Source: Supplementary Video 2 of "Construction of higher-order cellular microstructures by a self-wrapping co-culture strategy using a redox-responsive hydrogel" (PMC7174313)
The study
The authors grow a confluent single layer (a "cell sheet") of mouse NIH3T3 fibroblasts on a PEG-based hydrogel linked by disulfide bonds, which is designed to degrade in a mild reductant such as cysteine. They place other cells on the sheet and study how to build co-cultures from it.

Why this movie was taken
It tests the sheet with a second cell type on top. HepG2 (human hepatocellular carcinoma) spheroids, about 119 µm across when harvested, were left for 4 h to adhere to an NIH3T3 sheet about 6.5 mm across, grown for 3 days in a well of a 96-well plate. The medium was then replaced with 20 mM cysteine. Single panel, phase contrast time-lapse, 4x, grey scale, no fluorescent markers; the compact dark bodies in the first frame are the spheroids and the background layer is the sheet. The printed clock runs from 0:00:00 to 0:15:00 (read as h:min:s, so 15 min). Scale bar 500 µm.

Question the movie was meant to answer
What happens to the cell sheet and to the spheroids on it after cysteine is added, and when?

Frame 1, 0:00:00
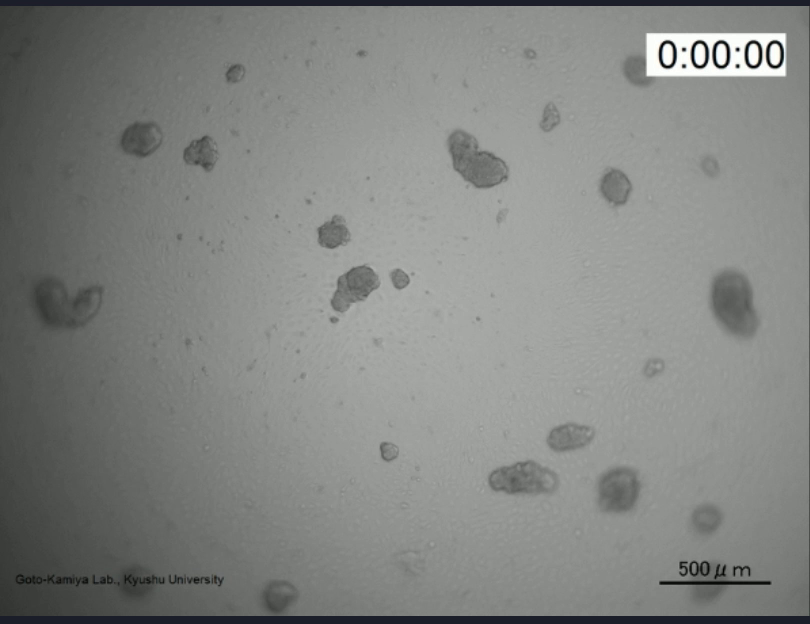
The NIH3T3 fibroblasts form a living layer held in balance between two sets of attachments. Integrins grip the gel beneath, while cell-cell junctions and secreted matrix such as fibronectin bind neighbours together. Fibroblasts pull constantly with actomyosin, so a confluent sheet is normally under tension, and the anchored gel resists it. Cysteine's thiol should exchange with the gel's disulfide crosslinks and dissolve that anchor. Unlike trypsin, it should largely spare the proteins joining the cells. The experiment therefore asks whether the sheet comes free intact, how its stored tension then shows itself, and whether the HepG2 spheroids travel with it.

At time zero the sheet is still spread and continuous: its flat, elongated cells give only a faint, locally aligned grain, with no tear or fold, and its margin lies beyond this roughly 3.6 mm field. The HepG2 cells remain in compact, cohesive bodies scattered widely over it, from about 80 µm to paired or elongated masses over 250 µm, probably spheroids that have clumped or begun fusing. None has visibly spread out onto the fibroblasts. Several lie out of focus, so they probably sit at different heights, perhaps on an uneven gel. A still frame cannot show how firmly they are attached; their movement with the sheet will test that.

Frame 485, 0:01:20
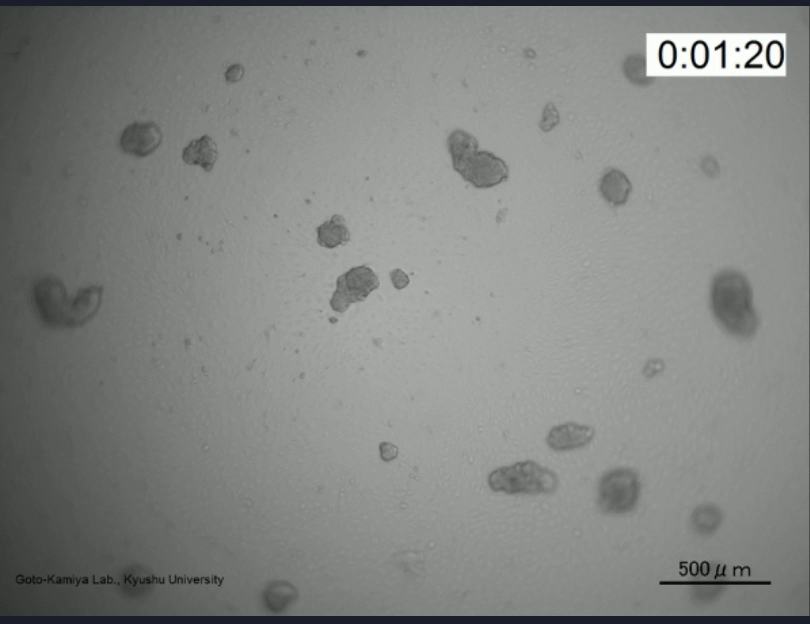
The fibroblast sheet is still anchored 80 s into the recording, and its tension remains balanced by the gel. The spheroids keep their spacing to within a few micrometres, no more than slight drift, and the faint cell grain between them shows no tear, fold or directed pull.

This does not mean the gel is unaffected. A crosslinked network stays solid until enough of its bonds are cut, so cysteine could already be exchanging with the disulfides while the sheet feels little change. Cysteine is small and should cross a thin gel in seconds to minutes, though the confluent cells probably slow its entry. Thiol-disulfide exchange at near-neutral pH typically takes minutes at this concentration, so a silent lag is plausible.

The HepG2 spheroids remain compact, with outlines unchanged, so cysteine has not visibly loosened their cell-cell adhesion. Staying put fits attachment, but they could also simply be resting on an immobile sheet.

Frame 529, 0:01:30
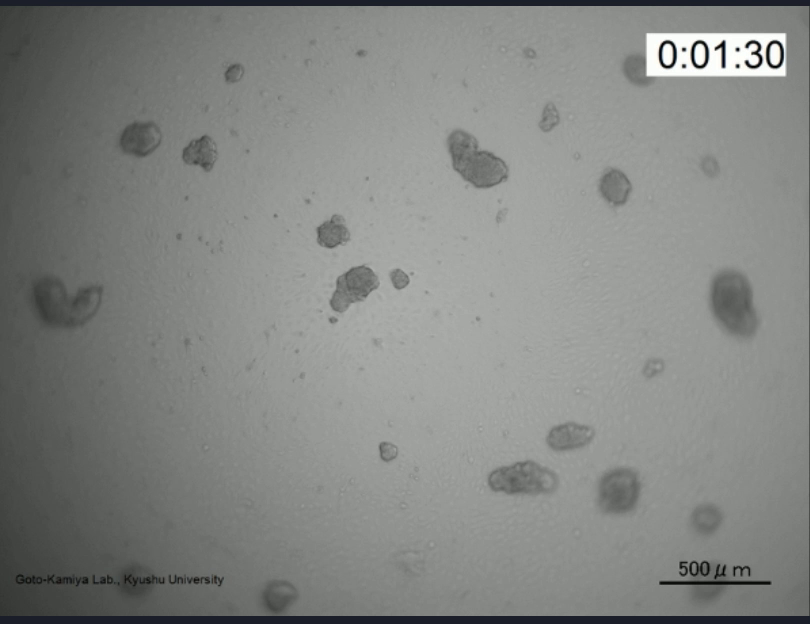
The fibroblast sheet is still held by the gel at 90 s. Over these 10 s the spheroids keep their positions, spacing and outlines, and no tear, fold or coordinated pull crosses the cell layer. Enough anchorage therefore remains to balance the fibroblasts' contractile pull, though the chemistry beneath could be well advanced, because a network of this kind can lose many crosslinks before it stops bearing load.

The fibroblast grain is no crisper or coarser than it was, so there is no sign that the cells are rounding, thickening or leaving the focal plane on a softened gel. The HepG2 bodies remain cohesive, and with the sheet immobile their attachment to it is still untested.

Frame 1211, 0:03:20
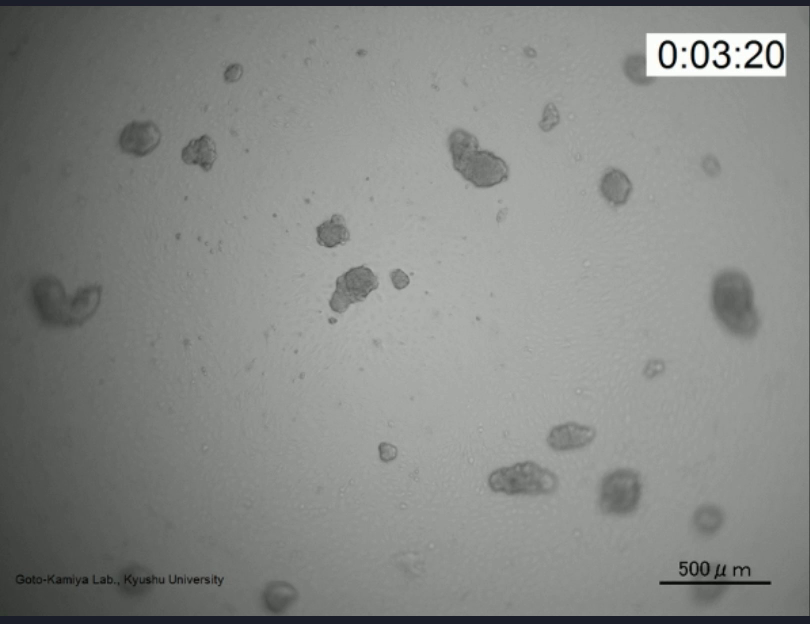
The gel still carries the fibroblasts' pull at 3 min 20 s: the sheet has not retracted, torn or folded, and its faint cell grain remains continuous between the spheroids. The silent lag has therefore lasted nearly two minutes more, as expected if cysteine must cut many disulfides before the network stops bearing load.

If anything, the spheroids have spread very slightly apart, those on opposite sides of the field shifting outward by only about 4-8 µm. Released tension should instead draw the sheet inward. A partly cleaved hydrogel typically takes up water and swells before it dissolves, so gentle swelling beneath the cells is one possible cause, but a small focus or magnification drift would look the same.

The HepG2 bodies keep their outlines, so their cell-cell adhesion still withstands cysteine. Shifts this small do not test how firmly they grip the fibroblasts.

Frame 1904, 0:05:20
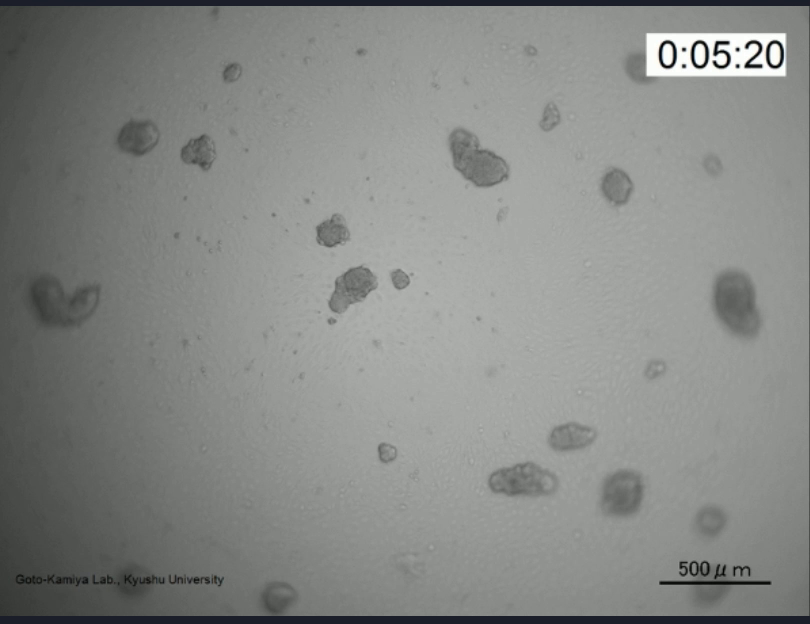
The gel still carries the fibroblasts' pull at 5 min 20 s, so the sheet stays spread, with its grain continuous and no tear, fold or retraction. The slight outward drift has continued: spheroids near opposite sides of the field have each moved a further 5-9 µm or so away from the centre, and one near a corner about 14 µm, while the central ones have barely shifted.

Because this persists in one direction, random jitter is less likely. The fibroblast grain drifts outward with nearby spheroids, so the layer and its passengers shift together, a stretch of about 0.5% in these two minutes and 1% since the start. Partial disulfide cleavage could let the gel swell and carry the cells with it, but a gel held to the well should swell mostly upward. That would tend to blur the cells, yet their grain stays equally sharp. Magnification drift, or peripheral cells tugging the centre outward, therefore remain real alternatives. The fibroblasts' stored tension is not yet visibly released.

The HepG2 bodies remain compact. Their grip on the fibroblasts remains untested by such a small, gentle movement.

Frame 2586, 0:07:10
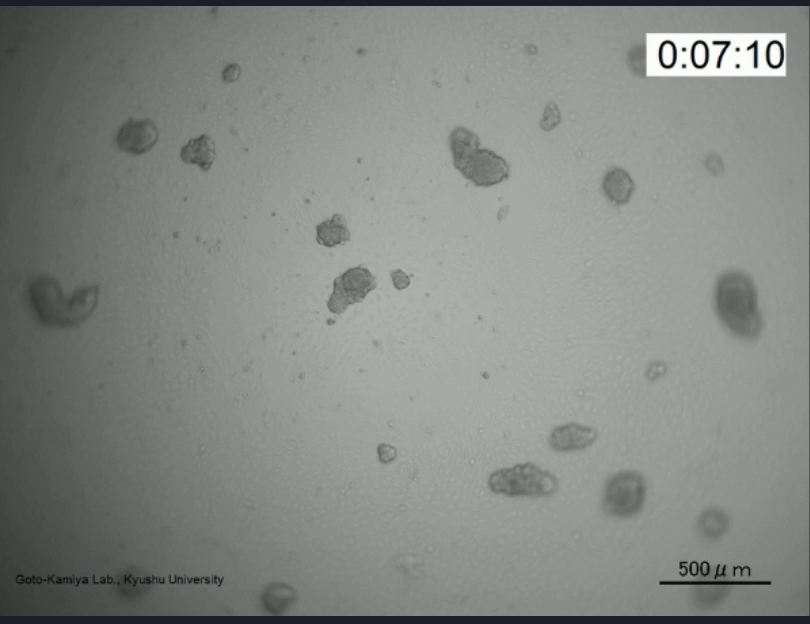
The gel still holds the fibroblast sheet at 7 min 10 s: the layer stays spread, its cell grain is continuous, and no fold, tear or inward recoil has begun. The slow outward drift continues, with spheroids near opposite sides of the field moving another 6-9 µm or so, up to about 14 µm near a corner, and central ones barely shifting. The stretch now totals about 1.5%, much the same across the field, with no acceleration to suggest that the anchorage is failing. If the gel is swelling as disulfides are cut, it remains a connected, load-bearing network. The grain stays in focus, which argues against focus drift, but a magnification drift is not excluded.

This lack of visible retraction does not prove adhesion is intact everywhere. The sheet's margin lies outside the field, so release could have started there unseen, and the centre would stay put until slack or tension reached it.

A small dark body, roughly 40 µm across, has sunk from above and come to rest on the fibroblasts by about 5 min 50 s. It could be a clump of cells shed from a spheroid out of view, or debris. The HepG2 spheroids in view keep their lobed outlines, so their cell-cell adhesion has withstood more than seven minutes of recording in cysteine.

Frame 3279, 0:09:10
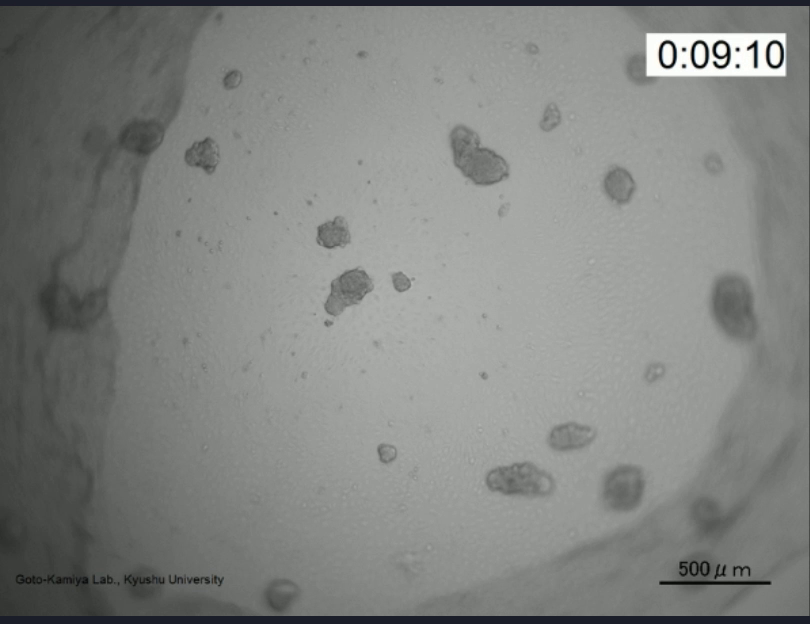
The fibroblast sheet is now releasing from its margin inward. From about 7 min 50 s its freed border sweeps in from one flank, then from about 8 min 30 s the other, as a darker, wrinkled, blurred band. It moves at up to about 12 µm/s at first and about 5-8 µm/s by 9 min. That is far too fast for fibroblast crawling, so this is probably elastic recoil of tension stored in the layer once the gel's anchorage gives way. Spheroids show through the band and the central grain continues, so the border is probably folding up over the sheet as a double layer. This supports the earlier suspicion of unseen release at the edge.

The sheet stays continuous, as expected if its cell-cell and matrix links survive cysteine. The slow outward drift has reversed near the margin: spheroids there move inward by about 15-50 µm, while central ones barely shift, suggesting that the centre is still held. One dark body, probably a spheroid, travels with the advancing flap at about the same 7-8 µm/s, the first sign that HepG2 cells grip the fibroblasts. The spheroids remain compact.

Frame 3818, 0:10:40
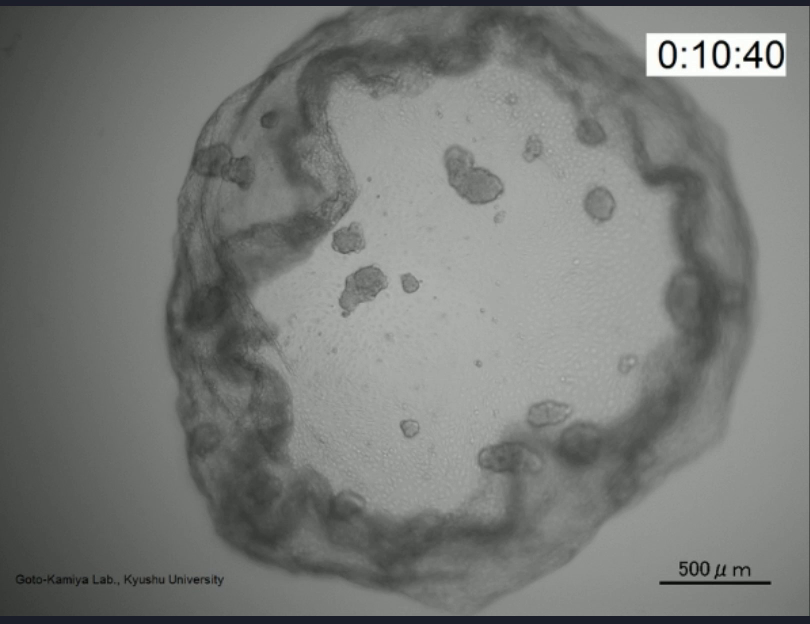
The fibroblast sheet has now come free of the gel apparently everywhere and is shrinking as one connected tissue. Its folded outline drew into view at about 9 min 40 s, then closed in at roughly 9 µm/s on one side. The nominal 6.5 mm sheet now has a footprint of about 2.7 mm, part recoil, part overlap at the rumpled border, which confirms the earlier double-layer reading.

The centre gave way last: spacings between central spheroids fell by about 13-17%, mostly after 9 min 50 s and fastest at the end. Stored actomyosin tension therefore spans the whole layer, and its grain now looks coarser, probably because the cells are shortening and thickening, though focus could contribute. The sheet shows no through-tear, so its cell-cell and matrix links hold.

The HepG2 spheroids travel with the sheet, intact, and none is evident on the vacated substrate. This is much stronger evidence of attachment, although those under the folded margin may also be trapped there.

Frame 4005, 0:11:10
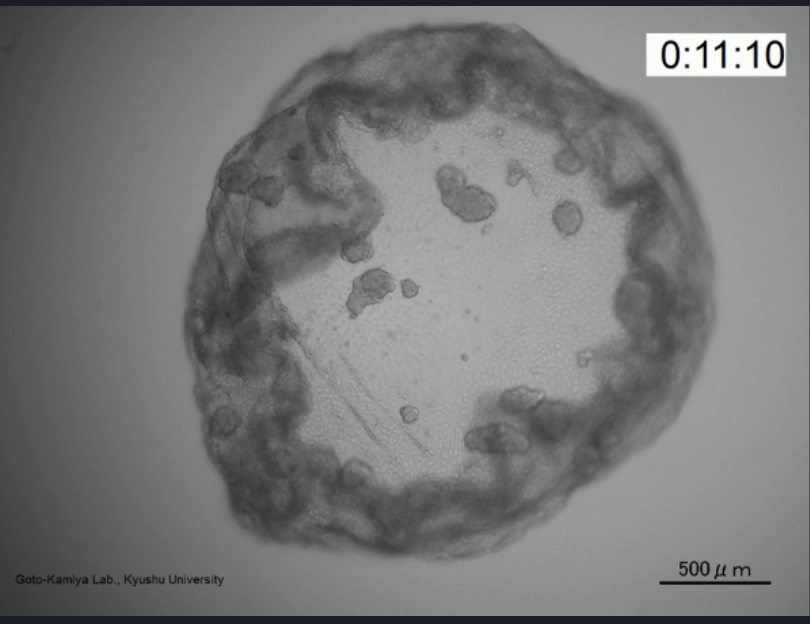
The free fibroblast sheet is now shrinking within its own plane, so this is no longer mainly a border folding over. In 30 s its width falls by about 10%, from roughly 2.7 to 2.4 mm, while most central spheroids draw 11-15% closer together, and one pair about 20%. The interior is therefore contracting at least as fast as the outline, with no remaining anchor evident. Stored elastic tension probably still contributes, with actomyosin continuing to shorten the cells, whose cobbled texture suggests rounding and thickening.

The shrinkage is uneven: one flank recedes at about 6 µm/s, the opposite one at about 3 µm/s. Straight, parallel lines appear across the thin central layer from about 10:50 and persist, probably creases where unequal contraction buckles the sheet rather than tears, since its surface continues around them.

The HepG2 spheroids keep their size as they are carried along. A small pucker beside one suggests it grips the fibroblasts and locally resists their shortening, though a chance crease is possible.

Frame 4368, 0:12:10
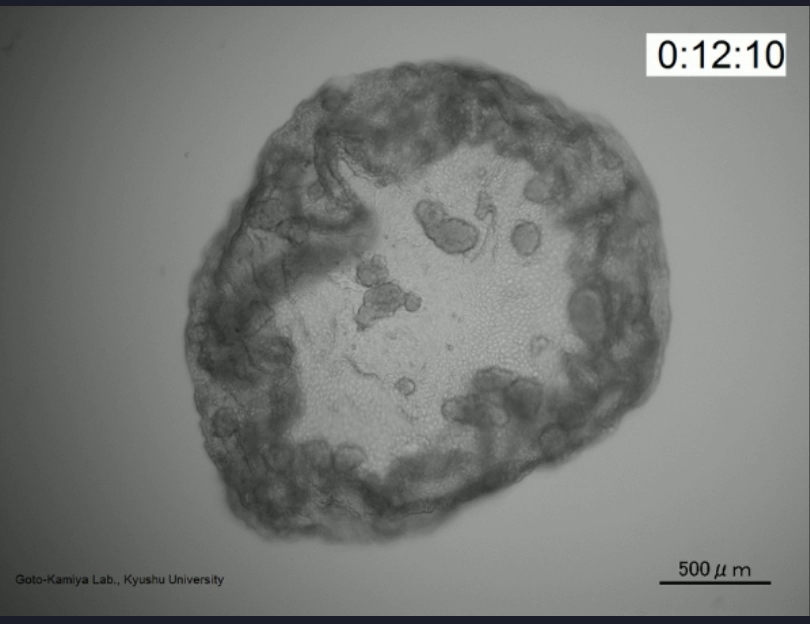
The free fibroblast sheet is still contracting, but its thin interior now shrinks far more than its outline. The outline loses only another 8-10% in the minute, from about 2.4 to 2.2 mm across, as its receding flank slows from about 6 to 2 µm/s and the opposite flank stalls, perhaps snagged or resting on the substrate. Most central spheroids, by contrast, draw 20-30% closer, except toward one rim, where it is about 11-14%. The single layer probably shortens more easily than the folded, crowded rim, which seems to resist being squeezed smaller.

The interior keeps shortening by about 4-5% every 10 s until about 11:40, then eases to roughly 2% by 12:10. Such decay suggests that stored tension is being spent, though drag and crowding could also slow it. The interior's cobbled texture is now more pronounced, consistent with rounding.

The former straight creases turn wavy and shorten instead of gaping, supporting buckling rather than tearing. The pucker beside the small spheroid lengthens into a fold between its neighbours, strengthening the idea that spheroids grip the fibroblasts and resist local shortening.

The HepG2 spheroids keep their size, and three are carried into apparent contact: the sheet gathers them passively, with no sign of fusion yet.

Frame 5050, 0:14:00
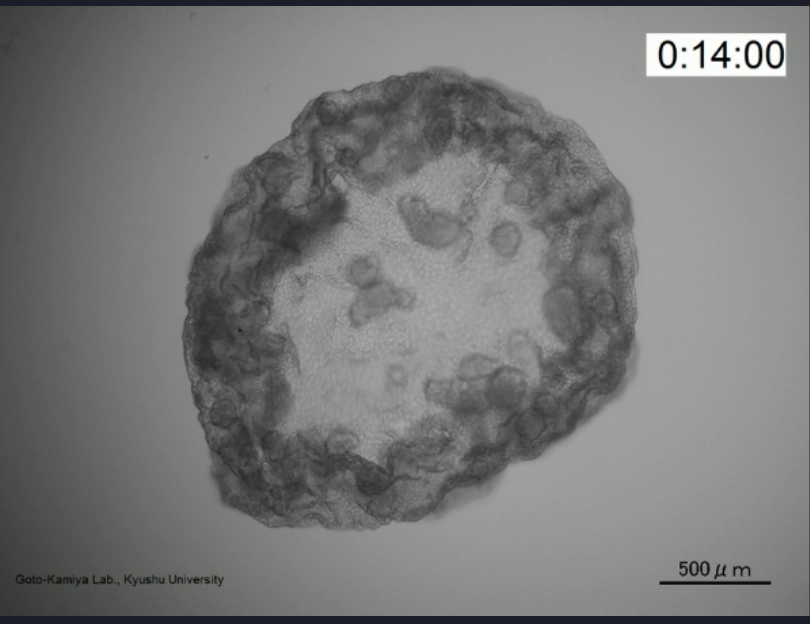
The freed fibroblast sheet is still contracting, but slowly: it loses only about 4-7% of its width in 110 s, to roughly 2.05 mm, against 8-10% in the minute before. Its receding flank eases from about 2 to 1 µm/s while the opposite flank stays put. Well-separated central spheroids draw about 8% closer, so the thin interior still shortens with the outline, but at only about 0.5% every 10 s. A slow, persistent phase fits actomyosin working against crowded, rounded cells, but passive creep of a viscoelastic tissue would look the same; in peeled NIH3T3 sheets, drugs against Rho kinase or actin remodelling did not prevent contraction (PMC13274700).

The central layer gradually loses focus as the rim sharpens, so the two lie at different heights. The sheet may be cupping, though drift of the whole sheet through the focal plane could also contribute; the fading creases therefore need not have smoothed out. One folded flap draws back roughly 100 µm toward the rim, suggesting it has not yet bonded to the layer beneath.

The HepG2 spheroids remain attached and distinct, including several now resolved intact within the folded rim; those in contact show no clear fusion.

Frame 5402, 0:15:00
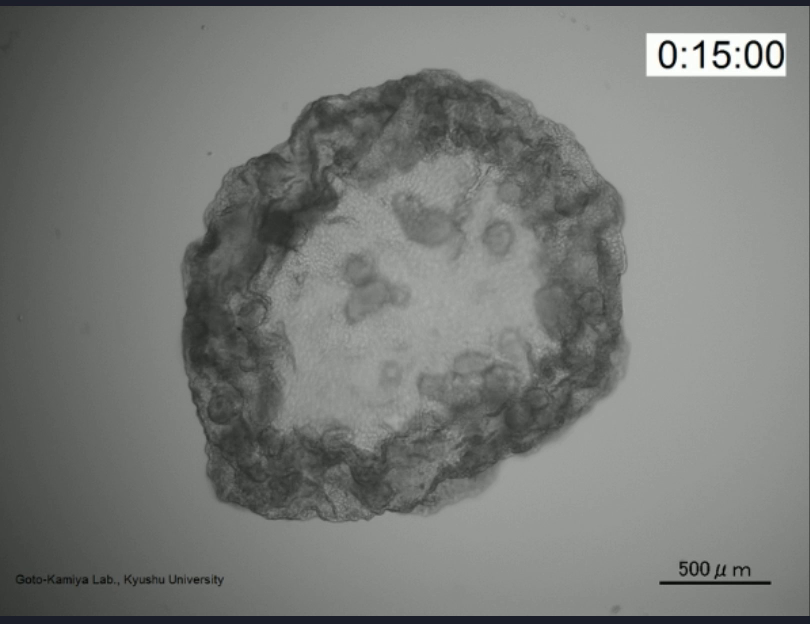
The freed fibroblast sheet is still tightening at 15 min but nears a plateau. It loses only about 2% of its width, to roughly 2.0 mm, as its receding flank slows to about 0.9 µm/s. Most central spheroids draw just 1-3% closer, so the remaining shortening is slight and uneven. Whatever tension remains, active or elastic, probably now works against crowded cells and the stiff, folded rim.

The rim is still rearranging: its dark inner flap draws back further while the nearby outer border bulges outward by some tens of micrometres. This suggests layers are sliding or partly unrolling, and strengthens the view that they have not yet bonded.

The HepG2 spheroids stay distinct and are carried along, with none visibly left behind or clearly fused. Over this recording, then, the sheet let go from about 8 min and was free by about 10-11 min, with no visible through-tear or spheroid dispersal. Cell viability cannot be judged from phase contrast, and the slow contraction does not settle it, since a passive sheet could creep in the same way.

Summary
NIH3T3 fibroblasts hold tension in their layer, and the gel beneath resists it. Cysteine should cut the gel's disulfides while largely sparing the links between cells. For nearly eight minutes the fibroblasts stay spread, with only a slight outward drift of about 1.5% in all (gel swelling or imaging drift). From about 7:50 the freed margin sweeps inward at up to about 12 µm/s, too fast for crawling and probably elastic recoil, folding over the sheet while the centre stays held. The centre gives way from about 9:50, and by 10:40 the sheet appears fully free. It then contracts throughout, quickly and then slowly: its width falls from about 2.7 mm (10:40) to 2.4 (11:10), 2.2 (12:10) and 2.0 (15:00), against a nominal 6.5 mm at the start. The thin interior shrinks more than the outline, notably from 11:10 to 12:10 (20-30% against 8-10%), and well-separated central spheroids end about 45-55% closer. The HepG2 spheroids ride along as compact bodies.

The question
On the clock, the sheet detaches from its margin inward from about 8 min to 10-11 min, and shrinks into one connected, thick-rimmed disc. The spheroids stay with it, crowded together but neither dispersed nor clearly fused. The movie answers this clearly for detachment and carriage: compare 3:20 (anchored), 9:10 (margin free, centre held), 11:10 (free, contracting) and 15:00 (near plateau). It answers only partly otherwise. The early margin lies outside the field, the delay between cysteine addition and 0:00 is not shown, and there is no cysteine-free control. That control matters, because dense NIH3T3 sheets on silicone can peel from their edges after a mere medium change (PMC13274700). Viability, and adhesion as opposed to trapping under the rim, are also unresolved.

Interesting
1. The centre holds for about two minutes after the margin appears. The paper's other 20 mM cysteine movie shows the same order: folded border in view at 6:20, central spacings steady until nearly 12 min. Cysteine may reach the gel faster at the edge, or peeling stress may concentrate there. The sequence is clear, the cause uncertain. Imaging the whole sheet over a fluorescent gel, with and without cysteine, would separate these.

2. Contraction decays from fast to slow. Elastic recoil followed by active shortening could explain this, but so could passive creep, drag and rim stiffness; in peeled NIH3T3 sheets, drugs against Rho kinase or actin remodelling did not prevent contraction (PMC13274700). The slowing is clear, the mechanism open. A myosin inhibitor such as blebbistatin before or just after release, with interior strain tracked, would test it.

3. Contraction gathers separate spheroids into contact and folds the rim around others, while a pucker beside one hints at local grip. This could speed HepG2 fusion and fibroblast wrapping; NIH3T3 cells folding microplates around HepG2 cells raised albumin secretion over long culture (PMC5852161). The gathering is certain, the grip moderately so, and the consequences here speculative. Differently labelled spheroids, confocal sections, gentle flow and a day of follow-up would test them.

